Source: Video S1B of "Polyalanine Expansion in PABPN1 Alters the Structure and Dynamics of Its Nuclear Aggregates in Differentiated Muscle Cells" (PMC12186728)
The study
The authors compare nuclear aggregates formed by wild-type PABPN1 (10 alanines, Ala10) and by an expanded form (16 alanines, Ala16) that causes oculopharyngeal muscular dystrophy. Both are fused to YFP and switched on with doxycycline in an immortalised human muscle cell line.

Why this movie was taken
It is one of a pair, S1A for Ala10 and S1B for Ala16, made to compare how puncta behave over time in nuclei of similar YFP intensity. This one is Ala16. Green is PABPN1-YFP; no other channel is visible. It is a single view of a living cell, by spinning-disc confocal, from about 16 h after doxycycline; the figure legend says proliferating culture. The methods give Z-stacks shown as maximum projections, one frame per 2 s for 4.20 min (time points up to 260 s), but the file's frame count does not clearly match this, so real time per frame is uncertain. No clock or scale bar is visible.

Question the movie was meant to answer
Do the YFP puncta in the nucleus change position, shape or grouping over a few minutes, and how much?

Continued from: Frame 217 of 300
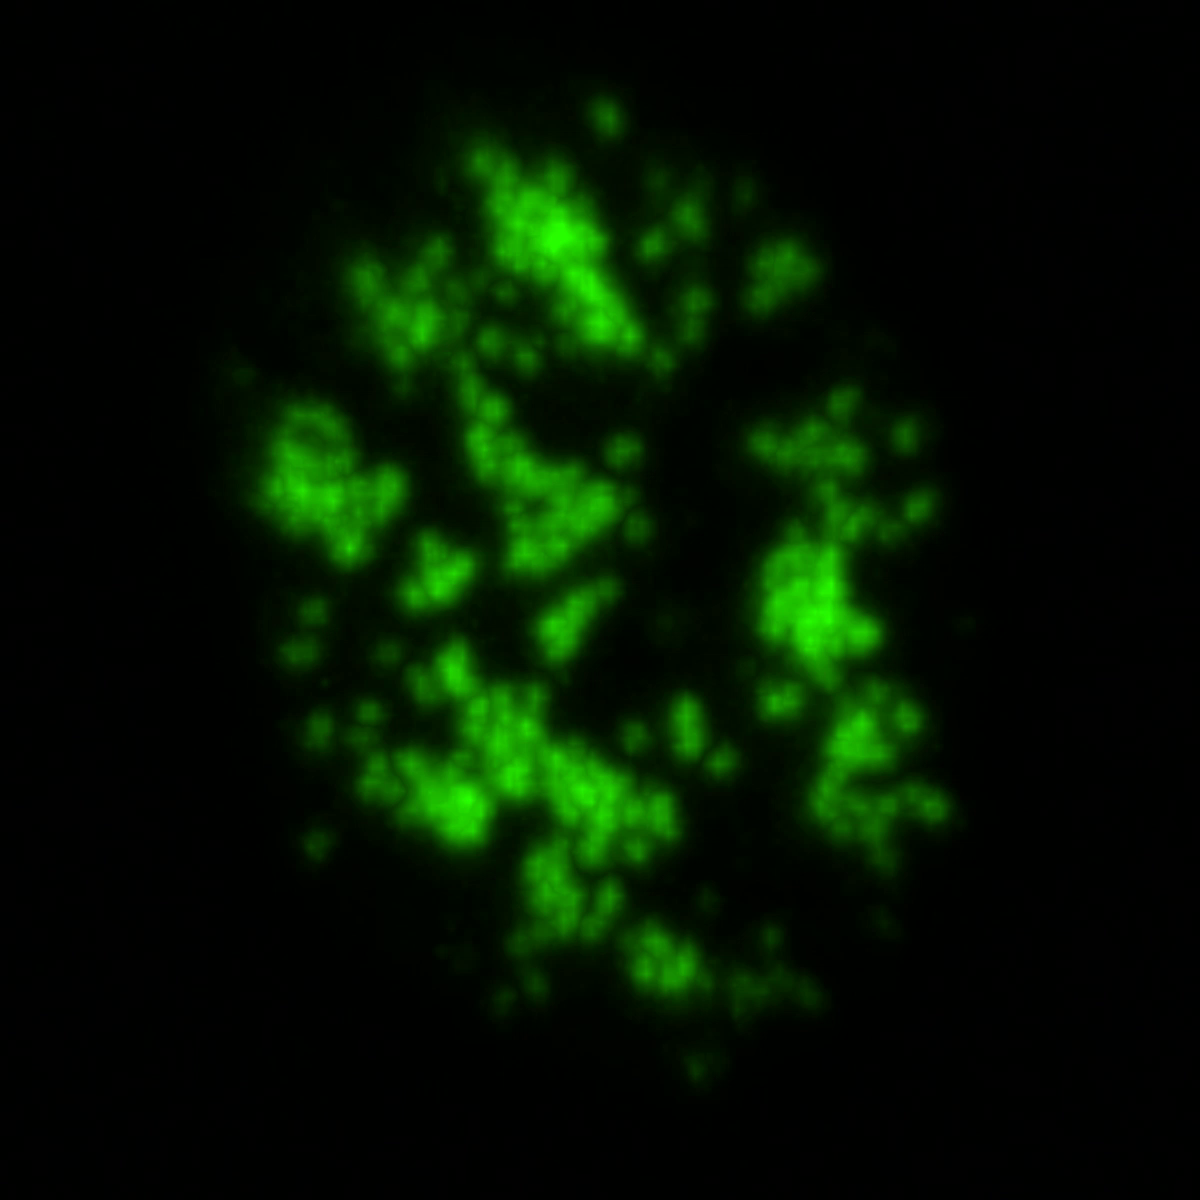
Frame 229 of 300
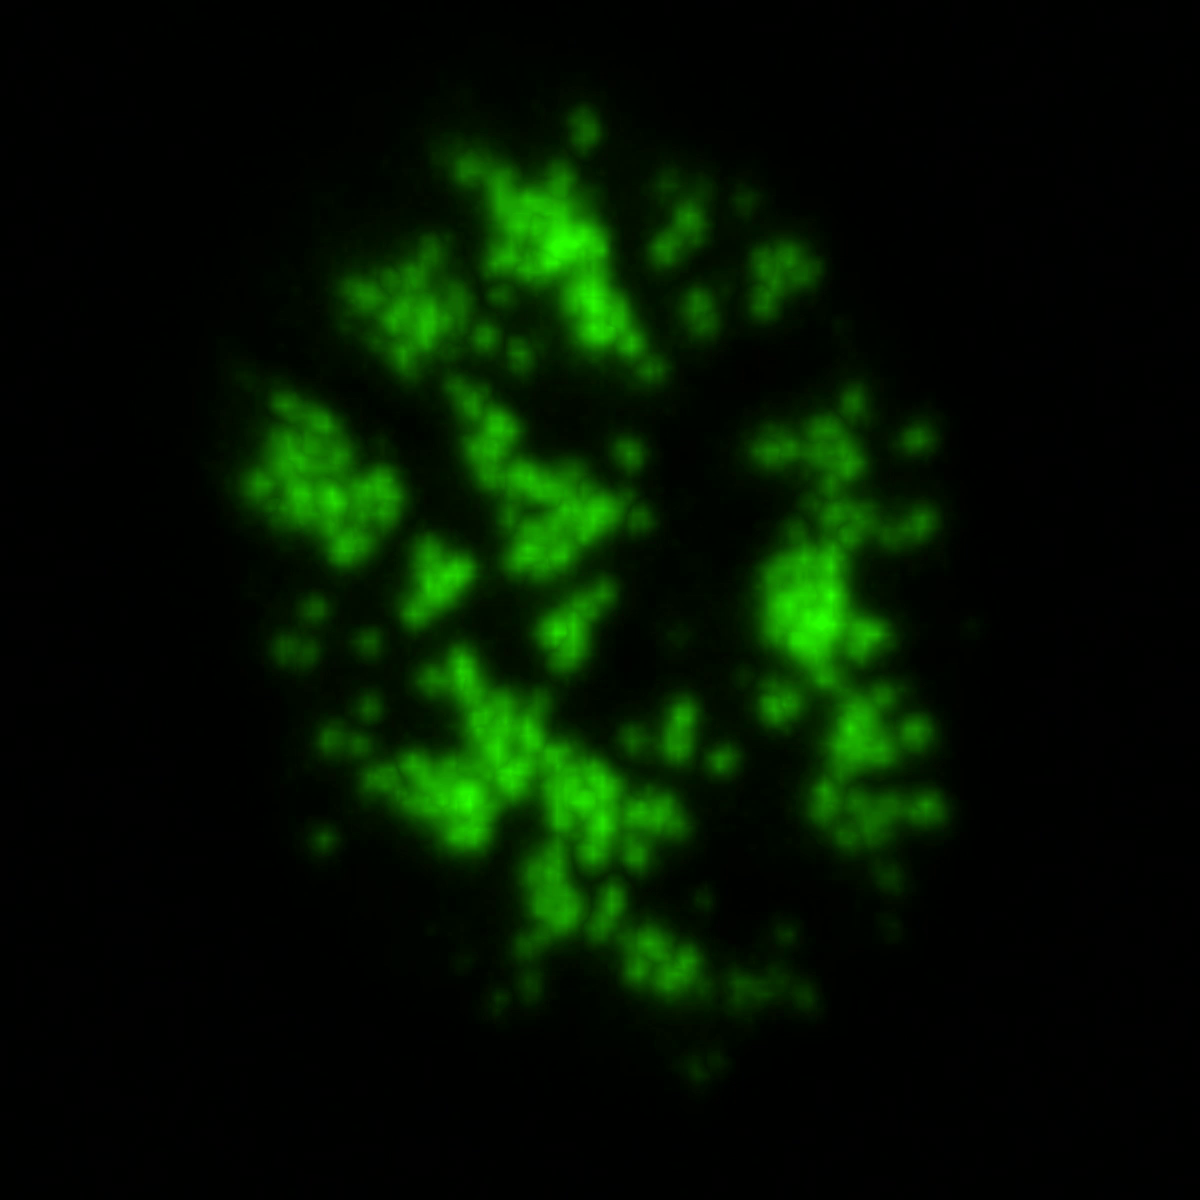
The Ala16 assemblies again make and lose contacts at their margins, and one new contact holds to the end of the interval. Beside the uppermost cluster, on the side facing the nuclear edge, two separate puncta close the dark space between them and lie end to end as a short rod. Two peaks remain within it, so they probably adhere without merging. In the lower nucleus, by contrast, outlying puncta line up into a short strand reaching the edge of the joined clusters, hold that link briefly, then separate into single puncta and a loose pair. Overlap in depth could mimic either link.

The left-edge cluster's upper lobe keeps its loop at first, then fills it and ends as a slanting, grainy lobe; that opening was reversible too, by repacking or tilting. The cluster up and to the left of the chain packs its arms into a broader mass. The chain's tip shortens and re-extends, while the puncta it shed remain a separate pair beside it. Being close is therefore not enough for recapture; probably chromatin keeps them apart, or their surfaces do not meet long enough to bind.

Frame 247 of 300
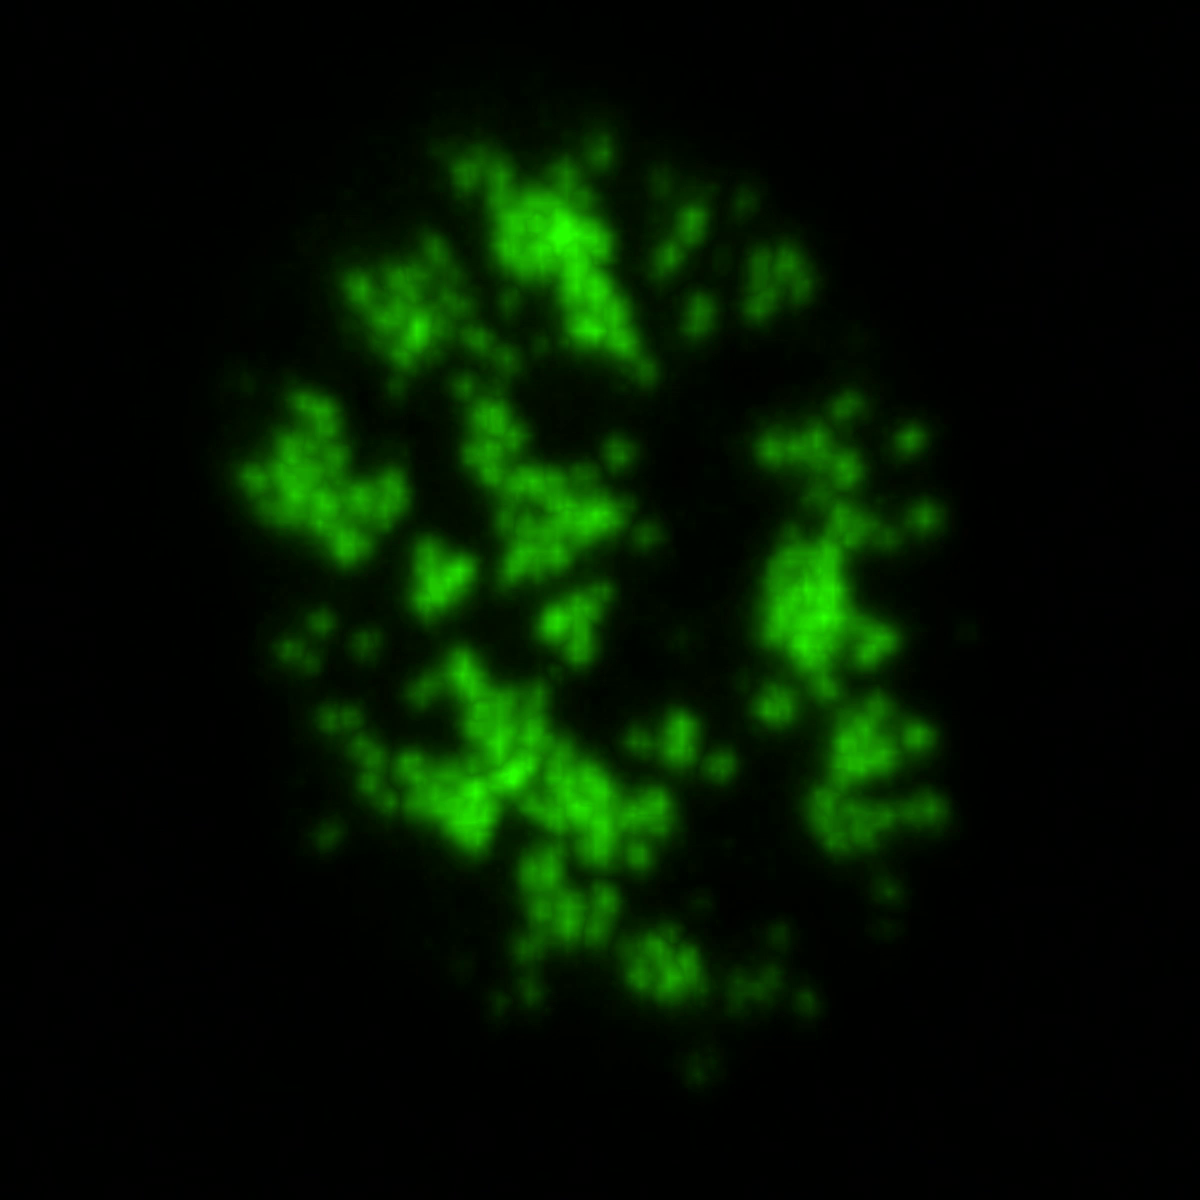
The Ala16 assemblies open and close the same weak point twice, which makes the arm of the joined lower clusters a good example of a reversible contact. The arm's head separates from the body as a rounded piece, rejoins, separates again across a dark gap and rejoins, never fusing into a thicker neck. Probably a few adhesive contacts form this hinge, and chromatin motion strains it while confinement brings the faces back together; tilting in depth could exaggerate the gaps.

Outlying puncta beside these clusters again line up into a string reaching their edge, so the earlier link can re-form. The puncta shed by the chain now trail along the lower edge of the cluster up and to the left, while the chain ends blunt, its base attached. Just below the joined clusters, a separate small rod packs against its neighbour, and the small cluster beneath the central one reopens into a branched wedge. Grain persists throughout, still favouring adhesion without coalescence.

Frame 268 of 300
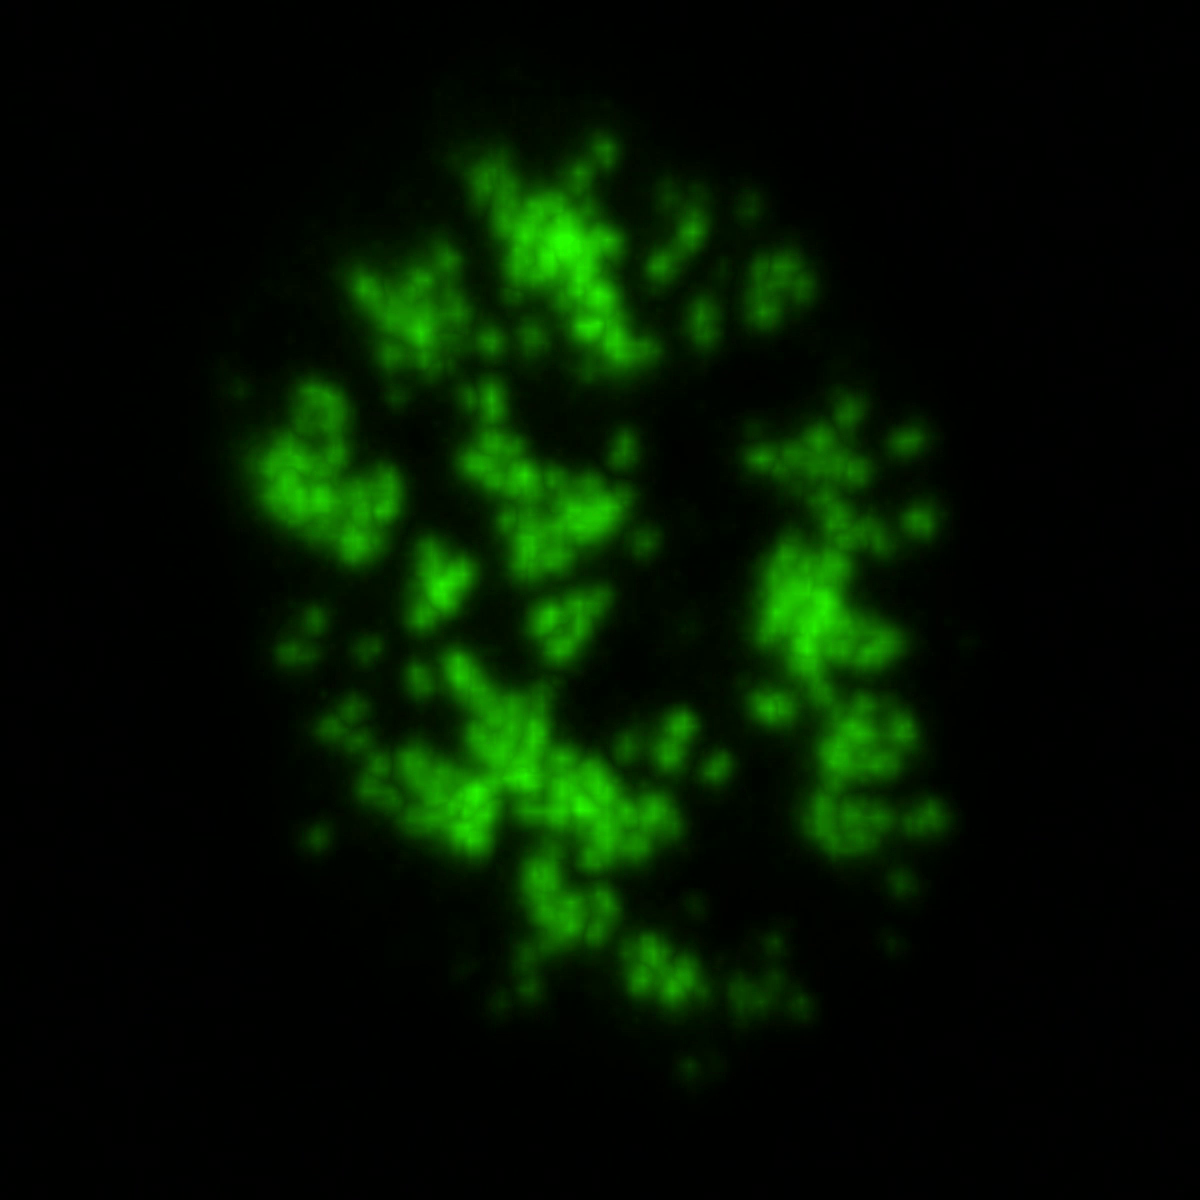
The Ala16 puncta shed by the chain now lose their grouping but stay in the same gap. They first trail along the lower edge of the cluster up and to the left, then gather, scatter, and end as two separate dim puncta between that cluster and the uppermost one. They neither fuse nor return to the chain, so local chromatin probably confines them more than adhesion holds them. The chain tapers, then its outer end stands off as a small, nearly separate piece while its base broadens against the central cluster, repeating the earlier weakness near the tip.

The left-edge cluster's upper lobe narrows at its neck, curls into a hook and ends as a loop, the shape it had filled in before. The uppermost cluster's tail bends and regains its outlying punctum. On the opposite side, the lowest cluster's arm breaks off as a single punctum. Losses and gains still balance without rounding, consistent with reversible adhesion, although tilting could produce the loop.

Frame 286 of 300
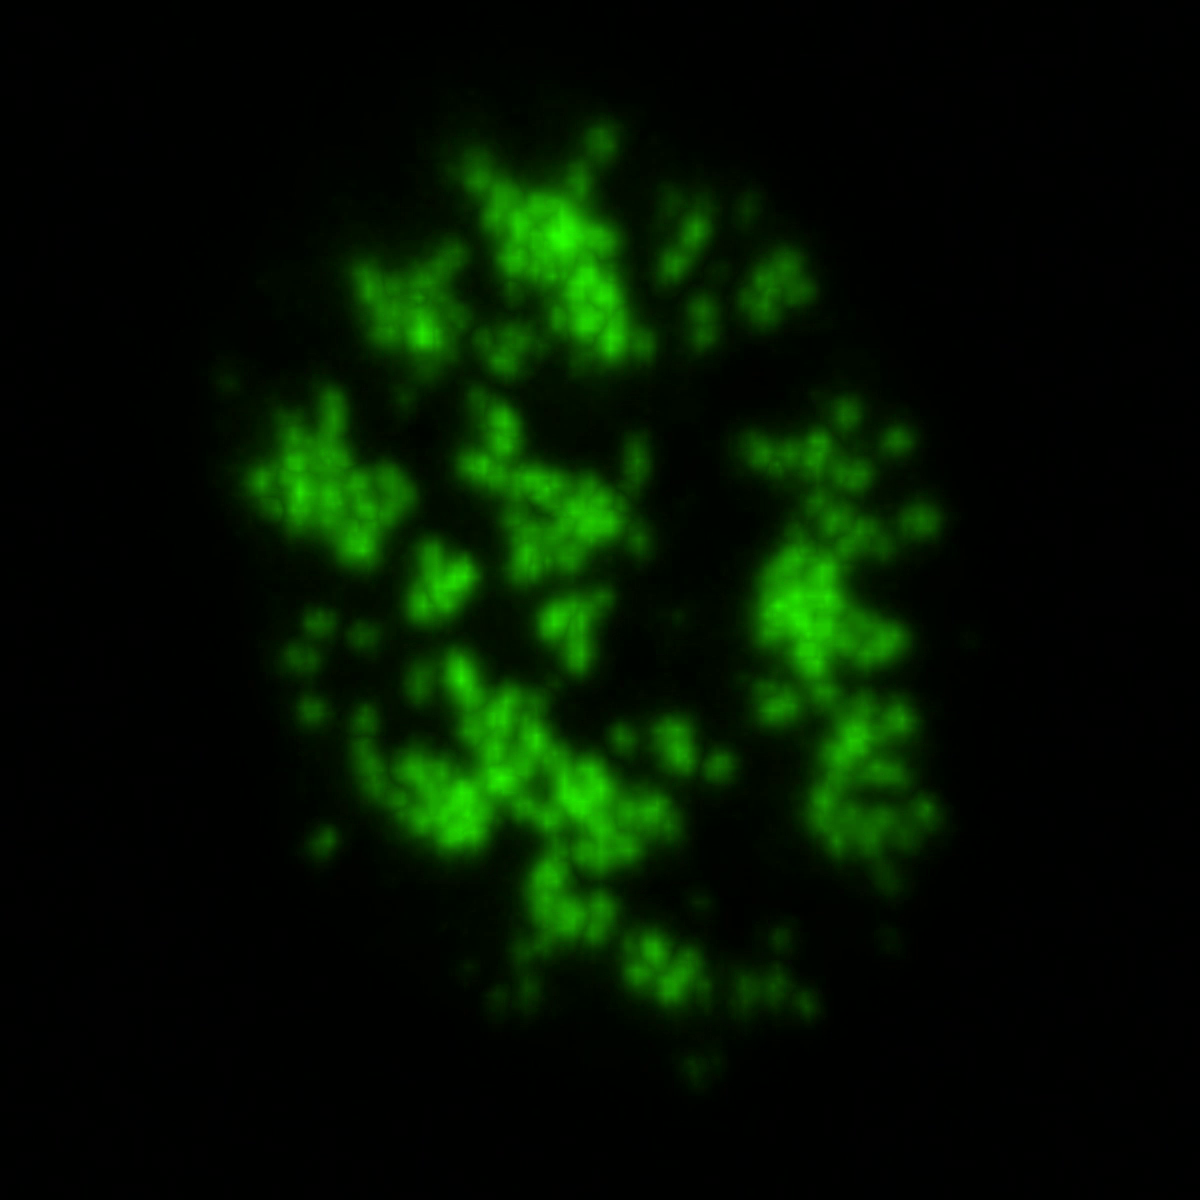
The shed Ala16 puncta regroup without rejoining a cluster: the two dim units line up into a short string toward the uppermost cluster, then gather into a small, grainy clump in the same gap. Their earlier scattering was therefore reversible, probably because chromatin confines them and keeps bringing their adhesive surfaces together. The chain takes its nearly separate end back into a taper, then thickens into an upright, beaded stub, its base still attached.

The left-edge cluster's lobe fills its loop and draws out into a narrow upright arm, while the small cluster beneath the central one opens into a Y shape and the central cluster's inner slit reappears. On the opposite side, the lowest cluster regains the punctum it had lost and joins its upper neighbour along the inner side. Near the lower left, a loose group splits, one punctum ending in a strand that reaches the joined clusters. Tilting could shape some outlines, but the persistent grain still favours reversible adhesion over coalescence.

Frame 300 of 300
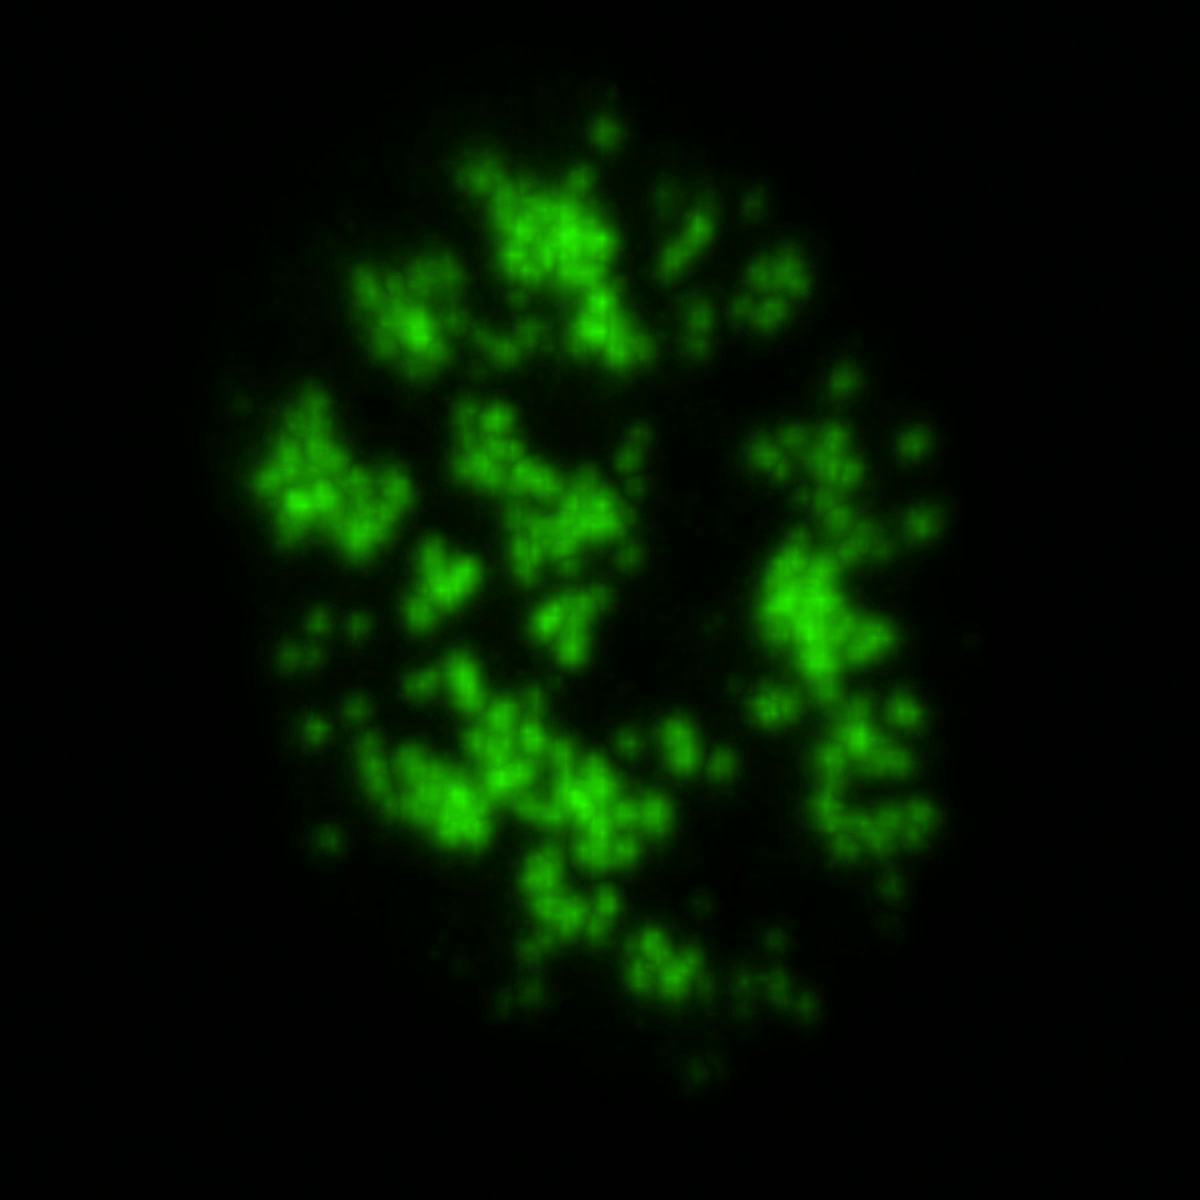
The Ala16 assemblies end the movie as they began, flexing and regrouping locally within a lasting overall layout. The chain changes most: the dim punctum beside its beaded tip briefly stands off toward the shed puncta, returns and packs against the tip, and the chain ends as a broad, grainy block still joined to the central cluster. The shed puncta open from their clump into a V, separate, and end as a loose string between the two upper clusters. The left-edge cluster's narrow arm broadens into a peak, while the uppermost cluster narrows at a waist above its tail and the punctum beyond its opposite tip stands farther apart again. The two puncta that paired beside this cluster still lie together as a rod, their peaks blurring and reappearing.

Across the movie, contacts form and break at the margins, but the large clusters keep their places and none rounds up. This fits adhesive puncta, probably jostled by thermal motion and confined by chromatin. It does not prove that they are solid: in other cells, puncta of Ala10 and a similar expanded form (17 alanines) recovered quickly after bleaching [PMC10403730], and association with DNA can limit fusion of viscous droplets [PMC7946874]. Slow fusion and protein exchange within puncta remain untested here.

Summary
PABPN1 normally binds poly(A) tails in the nucleoplasm. Here most visible Ala16-YFP is already packed into small puncta, which gather in grape-like clusters. The clusters behave as flexible, adhesive assemblies: their cores hold while marginal puncta part and rejoin. I give times as frames. The 300 frames hold 120 distinct images, so at one image per 2 s the movie would last about 4 min, with about 0.8 s per frame.

From frames 1 to 99, the chain on the central cluster flexes and its outer puncta approach different neighbours. The left-edge cluster's upper lobe splits off near frame 119, settles back, then opens more widely at frames 151–158 and returns again. At frames 146–151, for only three distinct images, the chain's end punctum leans to the cluster up and to the left; by 153 it is back on the chain. By frame 189 the chain sheds a fragment, which gathers, scatters and regroups nearby until frame 300. Two puncta beside the uppermost cluster pair up by about frame 221 and stay side by side to the end. Between 229 and 247, the arm of the joined lower clusters twice opens and closes.

The overall layout lasts, and no large cluster rounds up. Thermal and chromatin motion probably drive these changes, while adhesion and surrounding chromatin limit them.

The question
Yes: puncta change position, shape and grouping, but mostly locally. Puncta that can be followed throughout typically wander over a range of about one punctum width and finish about half a width from where they began; a few near the chain move roughly two widths. Their displacement over 60 images is only about two to three times that over one image, where free diffusion would give nearly eight times, so the motion is confined. Cluster centres shift by less than half a punctum width. Outlines change at lobes and arms, as in the left-edge cluster (frames 119–172 and 217–300). Grouping changes are mostly reversible, but the shed fragment has not rejoined the chain by frame 300 and the new pair has not parted.

The movie answers whether change occurs clearly, but how much only partly: there is no scale bar or clock, projection hides depth, and following favours the steadier puncta. Drift and rotation of the nucleus are small. In the paired Ala10 nucleus, clusters also hold their places while loose puncta rearrange, and its pattern changes no more than this one. One nucleus of each, with different crowding, cannot establish a difference.

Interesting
1. Most puncta stay small and distinct despite long contact. Their surfaces may adhere while solid interiors or an RNA or protein coat prevent mixing. Or they may be viscous liquids whose merging chromatin slows, as simulated for nucleoli [PMC8613291]. In other cells, Ala10 and Ala17 puncta recover quickly after bleaching [PMC10403730], so a solid interior should not be assumed. I am moderately sure of the persistence, less of the cause, because optical resolution also sets apparent size. Super-resolution imaging and photobleaching half a cluster would test this.

2. Contacts differ in strength: the chain's base loosened around frames 153–156 but held, while its tip broke repeatedly. The base may have more adhesive contacts or share an RNA or chromatin tether. I am moderately sure of the difference, and the tether is a guess. Volumetric tracking of contact lifetimes, with and without transcription inhibition or RNA depletion, would test it.

3. Shed puncta stay in one gap (frames 189–300), and a large empty region beside the central cluster persists. Chromatin or a nucleolus may shape where aggregates can move. I am fairly sure of the confinement, unsure of its cause. DNA and nucleolar labels, with tracking after chromatin decompaction, would test this.

